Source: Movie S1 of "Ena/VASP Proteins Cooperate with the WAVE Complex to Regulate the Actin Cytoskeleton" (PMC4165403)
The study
The authors ask whether Ena/VASP proteins and the WAVE regulatory complex, two separate promoters of actin polymerization, are connected through Abi, a subunit of the WAVE complex. They use purified proteins, cultured cells and Drosophila.

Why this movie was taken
To compare the edges of living macrophages dissected from abi mutant Drosophila larvae that re-express either wild-type Abi (left, dAbi) or Abi with both of its Ena-binding motifs mutated (right, dAbiΔEna), from the same genomic site. Top: cytoplasmic GFP (green), which fills the cell and does not label actin, Abi or Ena; spinning disc microscopy, cells on cover glass. Bottom: the computer-segmented outline of the same cell, coloured by local edge velocity: green is expansion, red is retraction. Yellow and orange presumably lie between; the white dot is not explained. The clock shows minutes and seconds, 00:00 to 08:46. No scale bar is given.

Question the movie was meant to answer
Do cell shape and edge movement differ between macrophages with the two versions of Abi, and if so how?

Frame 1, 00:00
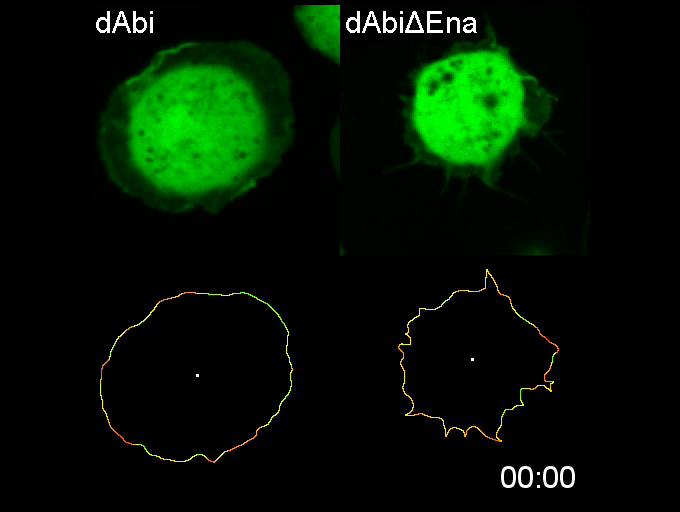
These are Drosophila larval macrophages spreading on glass, where a thin, actin-filled lamellipodium surrounds a thick body. From other work, Rac activates the WAVE complex, of which Abi is a subunit, and WAVE switches on Arp2/3 to nucleate branched actin that pushes the membrane out; Ena elongates filaments at their growing ends and slows their capping. Mutating Abi's Ena-binding motifs tests whether the two activities must be coupled through Abi to build and move this edge.

Cytoplasmic GFP roughly reports local cell thickness, so the bright body and dim fringe separate organelle-rich cytoplasm from lamellipodium; the dark holes are probably vacuoles that exclude GFP. The dAbi cell already holds a broad, nearly continuous lamellipodium with a smooth rim, and brighter strips near its margin are probably ruffles or folds. The dAbiΔEna cell is less spread, with only a narrow, uneven skirt, one wider lobe and many thin, filopodium-like spikes. These could be newly extended or retraction fibres left by a withdrawn edge; one frame cannot tell. The outline cuts off the faintest spikes, so it understates them.

Both edges mix expanding and retracting segments, so neither is resting. One cell per genotype, possibly at different stages of spreading, cannot yet establish a difference in dynamics.

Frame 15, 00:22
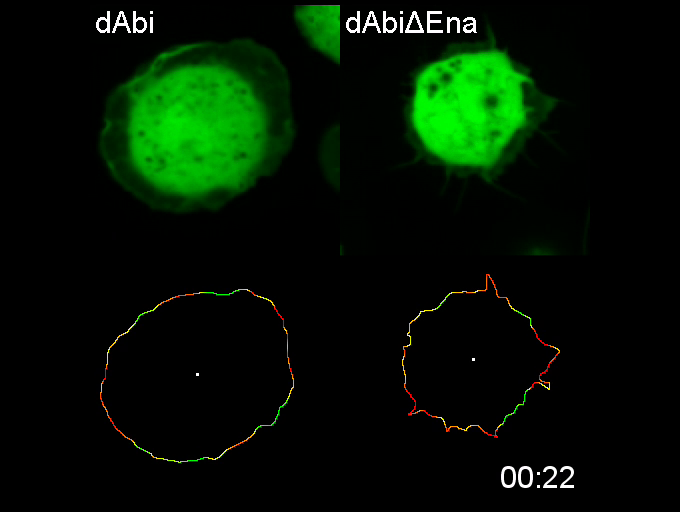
Both macrophages remodel their edges over these 22 seconds. The dAbi cell's spread area hardly changes, so protrusion and withdrawal roughly balance, while the dAbiΔEna cell loses about 3%. In the dAbi cell the upper-right margin advances until about 00:11 and then pauses, while the upper-left flank turns outward, so fresh sheet appears in front of the long fold that had lain along the rim there. Part of the lower-right flank also advances, the left margin withdraws and a notch in the lower rim smooths out. Its marginal folds turn over too: the bright strip on the lower-right flank fades and a fold on the left margin sharpens, as expected if ruffles form where the sheet lifts from the glass and then collapse.

The dAbiΔEna cell pulls in its one wide lobe from the sides, turning a rounded sheet into a pointed one whose tip holds its place, probably at an adhesion. This shows a spike-like shape can be left by retraction, though the longer spikes, which mostly stay put, could be of either origin. Meanwhile its narrow skirt advances between spikes on the lower-right flank, so this cell can still protrude locally.

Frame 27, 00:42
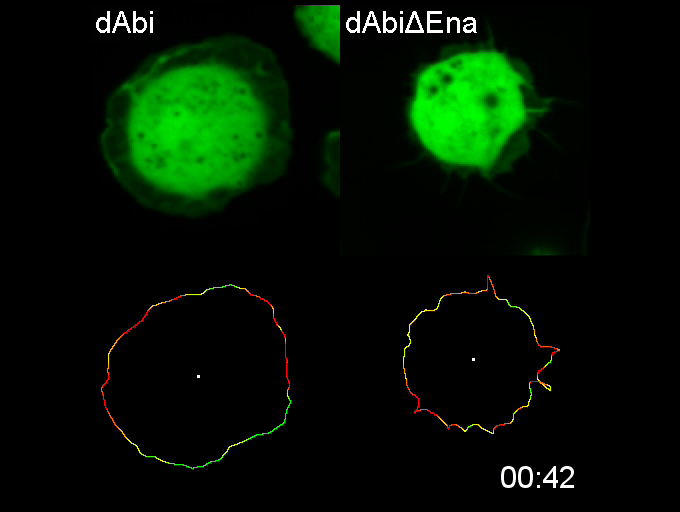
The dAbi cell organises its edge into broad sectors that keep their direction. The lower and lower-right flanks advance throughout these 20 seconds, and a separate lobe at the upper right pushes out almost as steadily, while the right margin between them withdraws and the upper-left flank turns inward after about 00:30. Spread area changes little, and the white dot drifts toward the lower, broader front, so it is probably the cell's centroid. Such sustained advance fits neighbouring stretches of branched actin pushing together, although actin is not seen. Beside a small fold near the upper-right rim, the sheet becomes thin enough for the outline briefly to loop inward; this is a local thinning or fold, not a retraction of the margin.

In the dAbiΔEna cell, the pointed lobe loses most of its remaining web, leaving thin spikes whose tips still hold their place. This strengthens the case that at least these are retraction fibres, probably anchored by adhesion. Rounded lamellipodia widen on both sides of the collapsing lobe. Losing Abi's Ena-binding motifs therefore does not abolish sheet-building here, as expected if WAVE and Arp2/3 still work.

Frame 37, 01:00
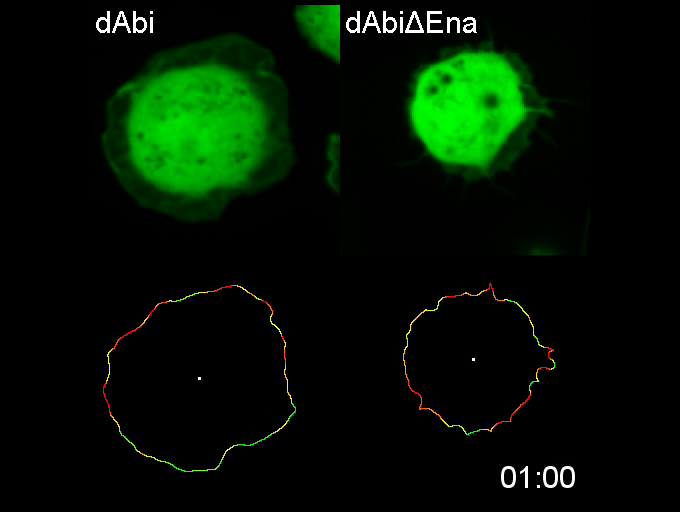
The dAbi cell keeps its polarity. The lower and lower-right flanks advance for a further 18 seconds while the upper-left flank withdraws, and the centroid keeps drifting toward the advancing side. The advancing front now splits into two lobes around a cleft. The cleft deepens mainly because its floor moves much less than its two neighbours, so protrusion is probably weak or held back there. The long fold along the retracting upper-left flank fades, as if it flattened or merged into the sheet. Beside the upper-right fold the margin now really pulls in to form a notch, so the thinning noted earlier may have preceded a local retraction.

The dAbiΔEna cell changes in smaller patches, and its centroid barely moves. Its clearest advance is at the bottom, where a short lobe of sheet grows out among the long spikes. The upper-right skirt creeps outward, but the lower-right skirt, which had been widening, slips back slightly. Its advance was thus brief, unlike the sustained dAbi sector. The long spikes shorten: those at the bottom draw in most, while the right-hand and lower-left ones persist as thin shafts. With no sheet lost around the bottom spikes at this time, their shortening is probably withdrawal of the fibres themselves.

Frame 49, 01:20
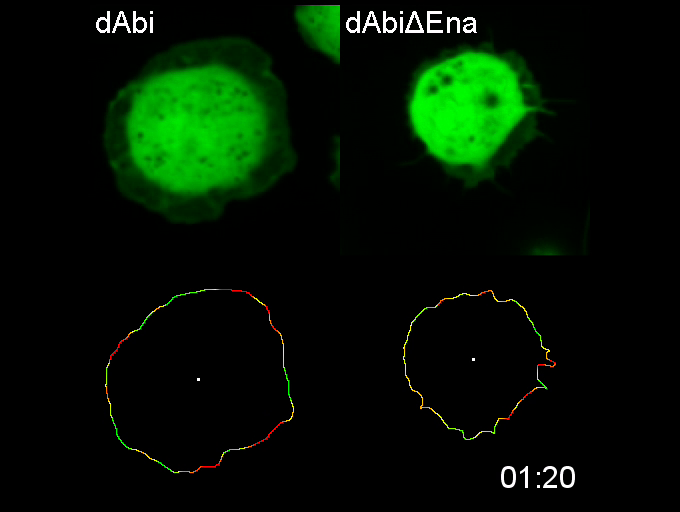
The dAbi cell begins to lose its single front. Its lower-right flank, which had advanced since about 00:22, stalls near 01:10 and then retracts, while the lower-left margin and the top push out. The left flank and the upper-right margin go on withdrawing, and the upper-left flank only stops withdrawing, so polarity is weakening rather than reversed. The changes run across long stretches of edge, as expected if branched-actin assembly is switched on and off regionally, probably against myosin pull or membrane tension. The cleft becomes slightly shallower as its floor creeps forward and its neighbouring lobes slip back. Fine folds appear in the lower lamellipodium, probably where the sheet buckles or lifts.

The dAbiΔEna cell still works in small patches with no net shift of its centroid. Its bottom lobe keeps growing, now for about 35 seconds, and the two long spikes there are nearly lost as the sheet moves out past their bases. The lower-right skirt continues to slip back, but a narrow tongue of its upper end grows outward beside a pre-existing spike. Sheet can thus form next to an existing spike, though GFP cannot show whether the spike guides it. The left margin is nearly still.

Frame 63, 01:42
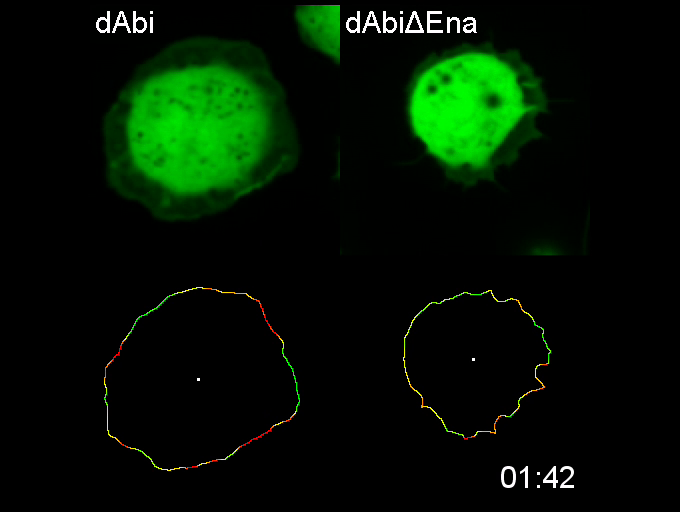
The dAbi cell now runs several broad fronts at once. The right margin and upper-left flank advance, while the upper-right and lower-right flanks withdraw, and the centroid stays put. The cleft disappears as its neighbouring lobes retract to near the level of its floor, and the lower-left corner pushes out, then stalls. A long bright fold builds along the retracting lower-right flank, fitting a sheet that lifts and folds back as it is drawn in, probably because retrograde flow or contraction outpaces assembly and adhesion is weak. GFP cannot separate these causes.

In the dAbiΔEna cell, the sheet beside the right-hand spike widens while the outlined spike shortens, leaving a blunter margin. The lower-right skirt stops slipping back and regrows slightly, with scallops between pointed corners, as if those points were anchored. The left margin barely moves, so protrusion remains local and small.

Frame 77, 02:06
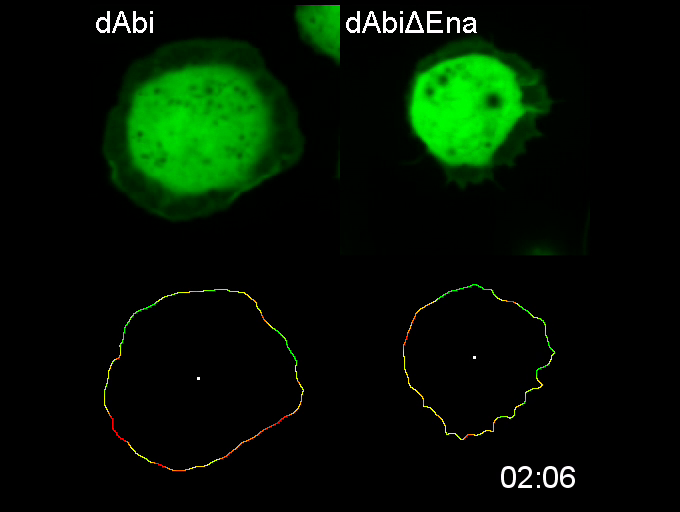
The dAbi cell passes protrusion sideways along its edge. On the right, advance moves up from the mid-margin into the upper-right flank, which had been withdrawing at 01:42, while the lower-right corner slows by 02:06. In neutrophils, WAVE complexes travel as waves, probably because the complex promotes its own recruitment and the actin it builds then inhibits it (PMC10332813); something similar may act here, though WAVE is not imaged. The upper-left flank keeps advancing and rounds into a shoulder. The lower-left corner, stalled earlier, now withdraws and gains a bright fold. The lower-right flank retracts more slowly, still folded, so folds again accompany retraction. These movements nearly balance.

The dAbiΔEna cell makes its first broad advance and gains about 4% in spread area. Its upper skirt widens into a rounded sheet that absorbs a small spike, clearest after 01:58, and the right and upper-right margin moves out with it. The sheet also fills gaps between points on the lower right, while the upper-left margin slips back slightly. Without Abi's Ena-binding motifs, neighbouring edge can thus still advance together, at least briefly.

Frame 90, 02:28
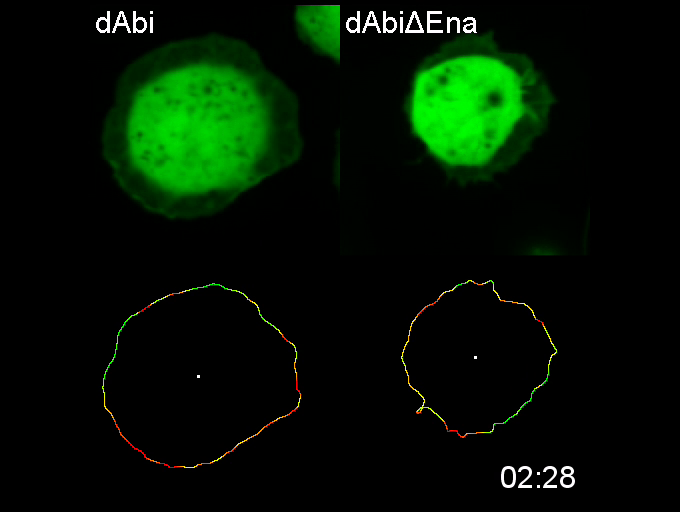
The dAbi cell again passes protrusion sideways along its edge, now on both flanks. On the left, advance slides from the upper shoulder down the side, smoothing out a small notch, while the shoulder itself begins to withdraw. On the right, it moves up into the hollow below the top, and the margin behind it retracts. Both shifts run the same way round the cell, counterclockwise as shown. This supports a travelling zone of edge activation, since tension released at random places would not obviously favour one sense, though it cannot be excluded. The top also advances, while the lower-left edge keeps slipping back. The lower-right fold fades as retraction there slows, strengthening the link between folding and inward movement.

The dAbiΔEna cell keeps gaining area, by about another 4%. It fills the gaps between its lower-right points, turning a jagged skirt into a nearly smooth front. Its upper sheet behaves differently: a corner pushes out from about 02:16, then by 02:28 the edge between two points sags. Here the pointed shape arises partly by protrusion, so not all points are retraction remnants. The outline's new lower-left spike is a faint, pre-existing one newly detected.

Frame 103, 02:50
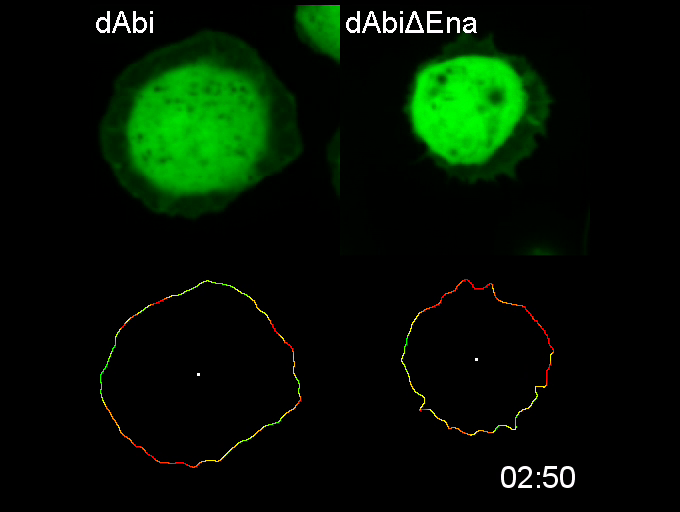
The dAbi cell still trades protrusion for withdrawal around a continuous sheet, so its centroid hardly moves. Advance fills the upper-right hollow and then concentrates over the top, where the rim grows into a blunt corner, while the right shoulder behind it withdraws. This fits continued sideways travel of edge activation. On the left, however, the same flank keeps advancing rather than passing the front on, so travel is not general. The lower-right corner shifts from retraction to weak advance, as the lower-left edge slips back.

The dAbiΔEna cell loses its coordinated front, and its spread area peaks near 02:36 and then falls. The lower-right skirt advances until about 02:42, but unevenly: one corner pushes out ahead of its neighbours, and the margin then stalls as points separated by scallops. These points again form partly by protrusion. Meanwhile the upper and right margins withdraw together, and the gap between the two upper points deepens, perhaps because the points are held by adhesion. Weaker filament elongation at the edge could explain such faltering, but Ena and actin are not seen.

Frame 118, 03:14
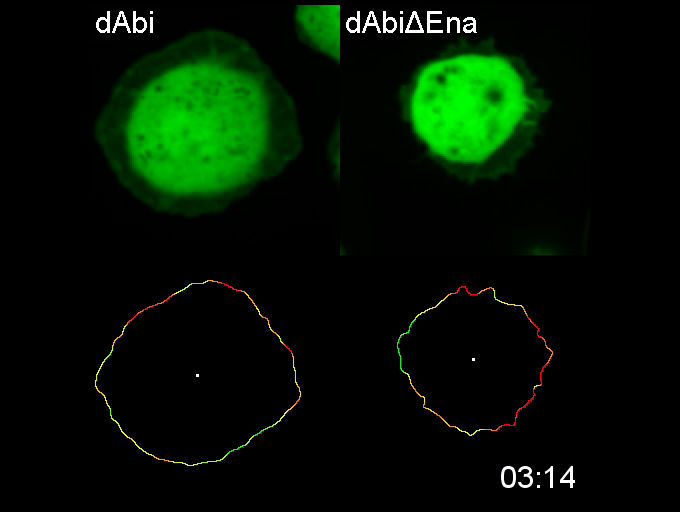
The dAbiΔEna cell now shifts its spread area to one side. Its left margin, nearly still until now, pushes out a small rounded lobe from about 02:55, while the right and lower-right skirt withdraws, with retraction spreading along the lower right by 03:10. Its outline centroid moves left, but the body stays in place, so the cell redistributes lamellipodium rather than migrating. The right-hand spike holds its tip as its flanks are drawn in, and radial streaks become more distinct there, probably folds or retraction fibres. The two upper points slip back along with the gap between them, so adhesion is not holding them firmly.

The dAbi cell makes gentler exchanges. Its left flank keeps advancing and narrows into a blunt corner as the upper-left edge beside it withdraws. The lower-left edge slows its retraction, and the lower-right flank, retracting earlier, advances slowly as a broad stretch. The crest of the top creeps outward while the upper-right flank beside it keeps withdrawing. The sheet stays continuous throughout, whereas the mutant's retracting edge remains pointed.

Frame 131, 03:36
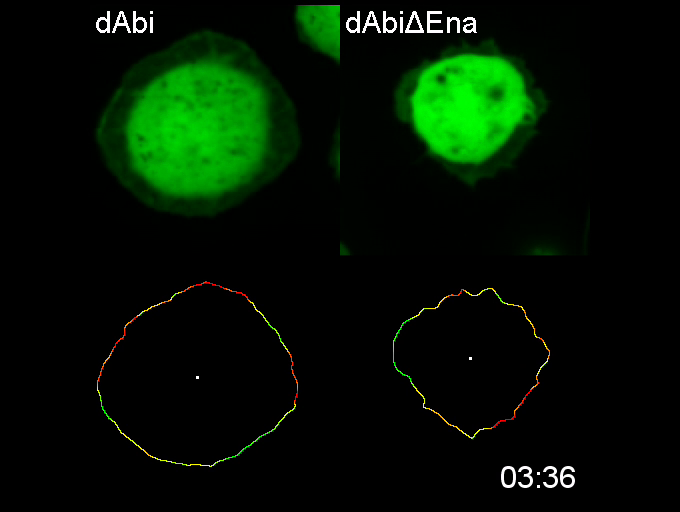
The dAbiΔEna cell keeps building sheet on one side while losing it on the other. Its left lobe widens as a smooth, rounded lamellipodium for the whole interval, now over 30 seconds of advance, so coordinated protrusion does not strictly require Abi's Ena-binding motifs. The lower-right skirt keeps withdrawing, and the right-hand spike's tip, previously steady, slips in slightly. Beside it, the radial streaks curve into bright arches around a dark gap next to the body. Retracting membrane is probably folding back there, which favours folds over straight retraction fibres; a macropinocytic cup is possible, but no closure is seen.

The dAbi cell becomes rounder. Its lower-right flank advances as one broad front, filling a shallow hollow while the right corner and the top withdraw. The left corner stops advancing and slips back as the lower-left margin below it starts to move out. The left flank thus now passes protrusion sideways, as it had not at 02:50, although lower membrane tension could also favour these hollows.

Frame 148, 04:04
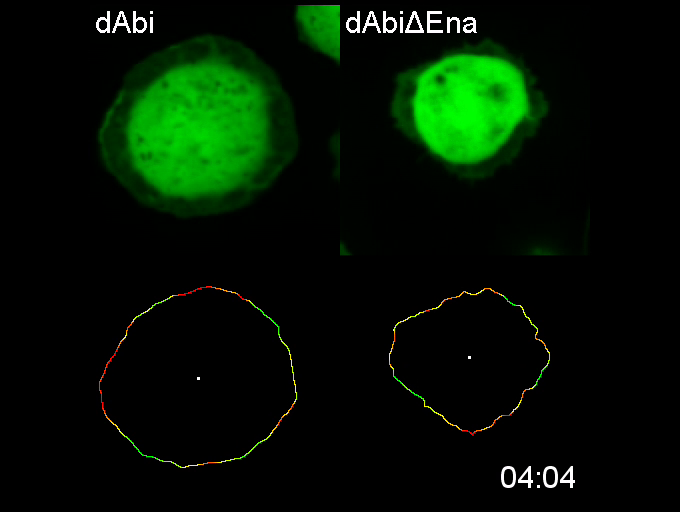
The dAbiΔEna cell's left lobe reaches the end of its advance. It pushes smoothly until about 03:50, then its leading margin stalls and begins to slip back between two corners, while protrusion continues on the flank below and fills the hollow there. The mutant edge can therefore also pass protrusion sideways, so that behaviour is not unique to dAbi. On the opposite side, lower-right withdrawal slows and a short stretch beneath the right-hand spike turns outward by 04:04. The bright arches collapse and their dark gap disappears by about 03:54. No new vacuole is seen in their place, which favours a fold that flattened or merged with the body over macropinocytosis.

The dAbi cell continues to round up: the top and left margin withdraw as the upper-right flank, the lower-right flank and the lower-left corner advance, with little centroid shift. A bright fold now lines the retracting left margin, again linking folding to inward movement, probably because flow or contraction outpaces assembly. A fainter arc also appears in the lower-right sheet while its edge is still moving out, so not every fold waits for retraction.

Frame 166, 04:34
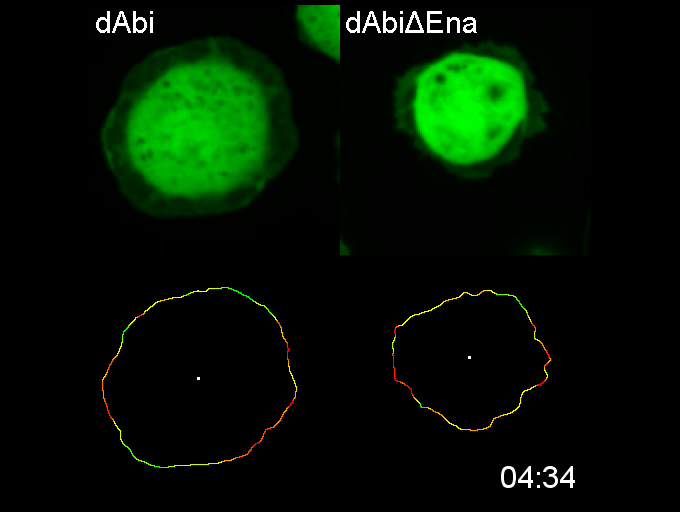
The dAbi cell passes protrusion along its edge again: advance leaves the upper-right flank and reaches the top, which stops withdrawing by about 04:24, while the right margin behind it pulls in to form a shallow hollow. The upper-left flank also turns to slow advance. With the lower-left corner bulging out and the lower right withdrawing, the cell stops rounding up. The lower-right fold persists beside retracting edge, consistent with the earlier link between folding and inward movement.

The dAbiΔEna cell loses the rounded front of its left lobe. The middle slips back until the margin is nearly straight between two corners, and the lower corner then withdraws by 04:34. Protrusion below the right-hand spike builds a second corner, then also fails by 04:34, leaving a notch between the two points. Yet its upper-right sheet fills out smoothly. This edge thus still starts coordinated advance, but several advances end as points; weaker filament elongation or uneven adhesion could explain that. Neither centroid shifts appreciably.

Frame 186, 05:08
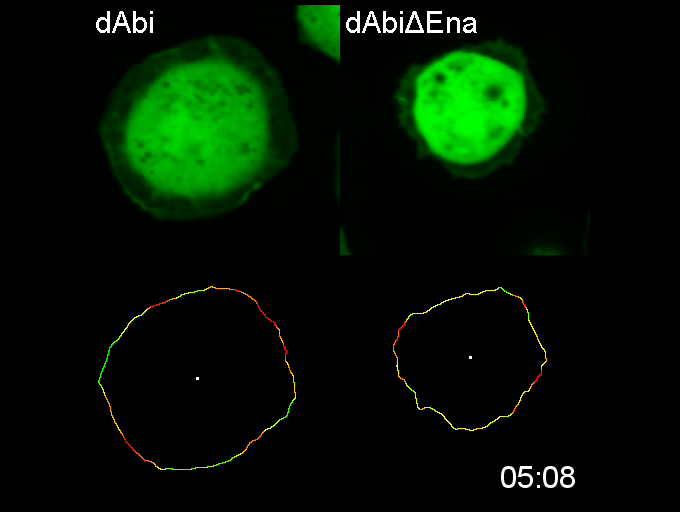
The dAbi cell again passes protrusion along its edge, at three places. On the left, advance slides from the upper flank down to mid-margin and builds a blunt corner by 05:08. At the lower left, the corner that had bulged out switches to withdrawal by about 04:50 and gains a bright fold, while the bottom next to it takes over the advance. On the right, withdrawal spreads up from the right margin across the upper-right flank that had just advanced, reaching the top as the lower-right corner pushes out. Withdrawal following advance suggests that a stretch of edge becomes briefly refractory, or that tension pulls it back.

The dAbiΔEna cell finishes dismantling its left lobe. The sheet slips back unevenly, leaving a jagged margin with small bright streaks, probably folds, so folding during retraction is not special to dAbi. The lower of the two right-hand points is drawn in, so their notch disappears by loss rather than filling. Above the right-hand spike, however, sheet fills a hollow to give a straight edge, while the upper-right sheet rises into another corner. Neither centroid shifts appreciably.

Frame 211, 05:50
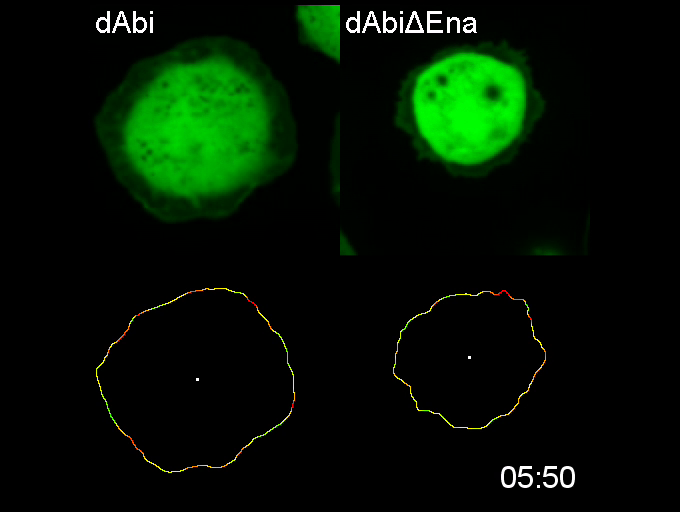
The dAbi cell keeps passing protrusion along its edge. On the left, advance slides past the blunt corner into the flank below, while withdrawal shifts further down; on the right, advance leaves the corner for the lower-right flank, and the corner begins to retract by 05:50. Margin on the lower left that was withdrawing at 05:08 now edges outward, so any refractory state there lasts less than about 40 seconds, but the upper-right flank goes on withdrawing for the whole interval, so recovery is not equally quick everywhere. Retreating stretches leave shallow hollows on the upper left and bottom, making the outline more angular, so corners alone do not distinguish the genotypes. The lower-right fold fades as that flank turns outward, again as expected if folds form during withdrawal.

The dAbiΔEna cell rounds out its upper-left sheet, especially around 05:30–05:40, another brief coordinated advance, and its lower-left edge fills in slowly, while the left margin between them slips back. Its upper-right corner stalls and withdraws unevenly, leaving short points, consistent with weaker elongation or patchy adhesion. A vacuole-like hole becomes distinct, either by swelling or by entering the focal plane. Neither centroid shifts appreciably.

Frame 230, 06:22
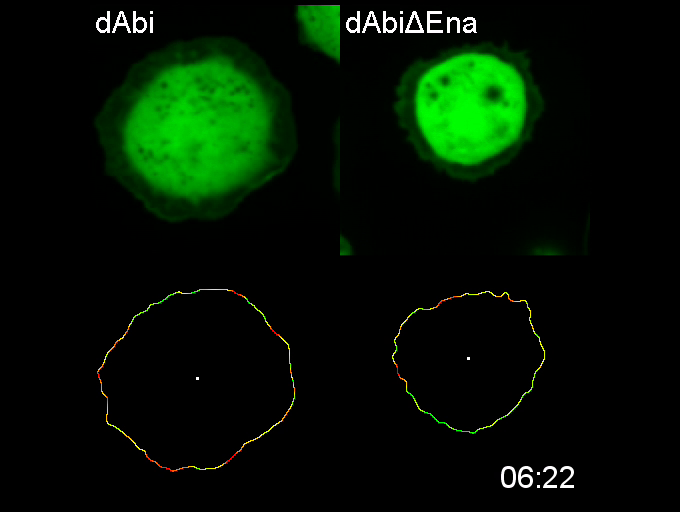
The dAbiΔEna cell makes one of its broadest advances, in two steps. Its upper-left flank moves out first, until about 06:14, as the edge above it slips back. From about 06:06 sheet then fills the lower-left gap and the neighbouring bottom and lower-right hollows, joining separate patches into an almost continuous lamellipodium. A patchy skirt is therefore a passing state of this cell, and branched-actin assembly can still spread along the edge without Abi's Ena-binding motifs. Its rim stays finely scalloped even while advancing, which fits uneven filament elongation or patchy adhesion. The left corner between the two fronts hardly moves and breaks into small points, and the short upper-right points persist.

The dAbi cell also fills hollows: its upper-left flank advances after about 06:00, and the advance spreads toward the top. The left corner slips back while the margin below pushes out a new corner. The lower-right flank stops advancing, weakly withdraws and regains a bright fold, again linking folds to failing protrusion.

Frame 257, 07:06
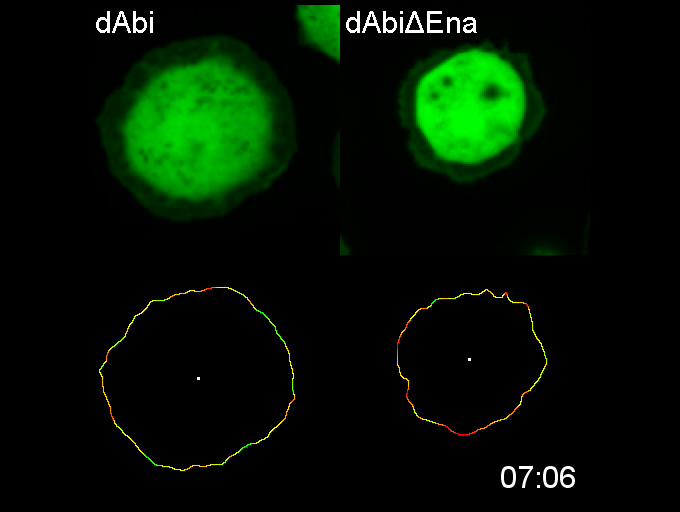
The dAbiΔEna cell ends its broad lower advance and takes back part of the sheet. Protrusion shifts from the bottom toward the lower left, where it builds a blunt corner until about 06:42. The front then stalls, and the bottom is retracting by 07:00. Advance here therefore lasts tens of seconds and can move sideways, as in dAbi, before tension or slower assembly wins. A notch opens below the right-hand point as that point creeps outward, and the left margin withdraws. Its outline straightens, but faint points persist in the GFP, so that smoothness is partly a detection limit.

The dAbi cell passes protrusion over its top into the upper-right flank, filling the shallow hollow there by 07:06. Withdrawal follows at the top, again fitting a travelling activation zone. The new lower-left corner is pulled in while the bottom-left edge turns from retraction to slow advance. As the lower-right flank edges outward, its fold fades, again tying folds to withdrawal. Neither centroid moves appreciably.

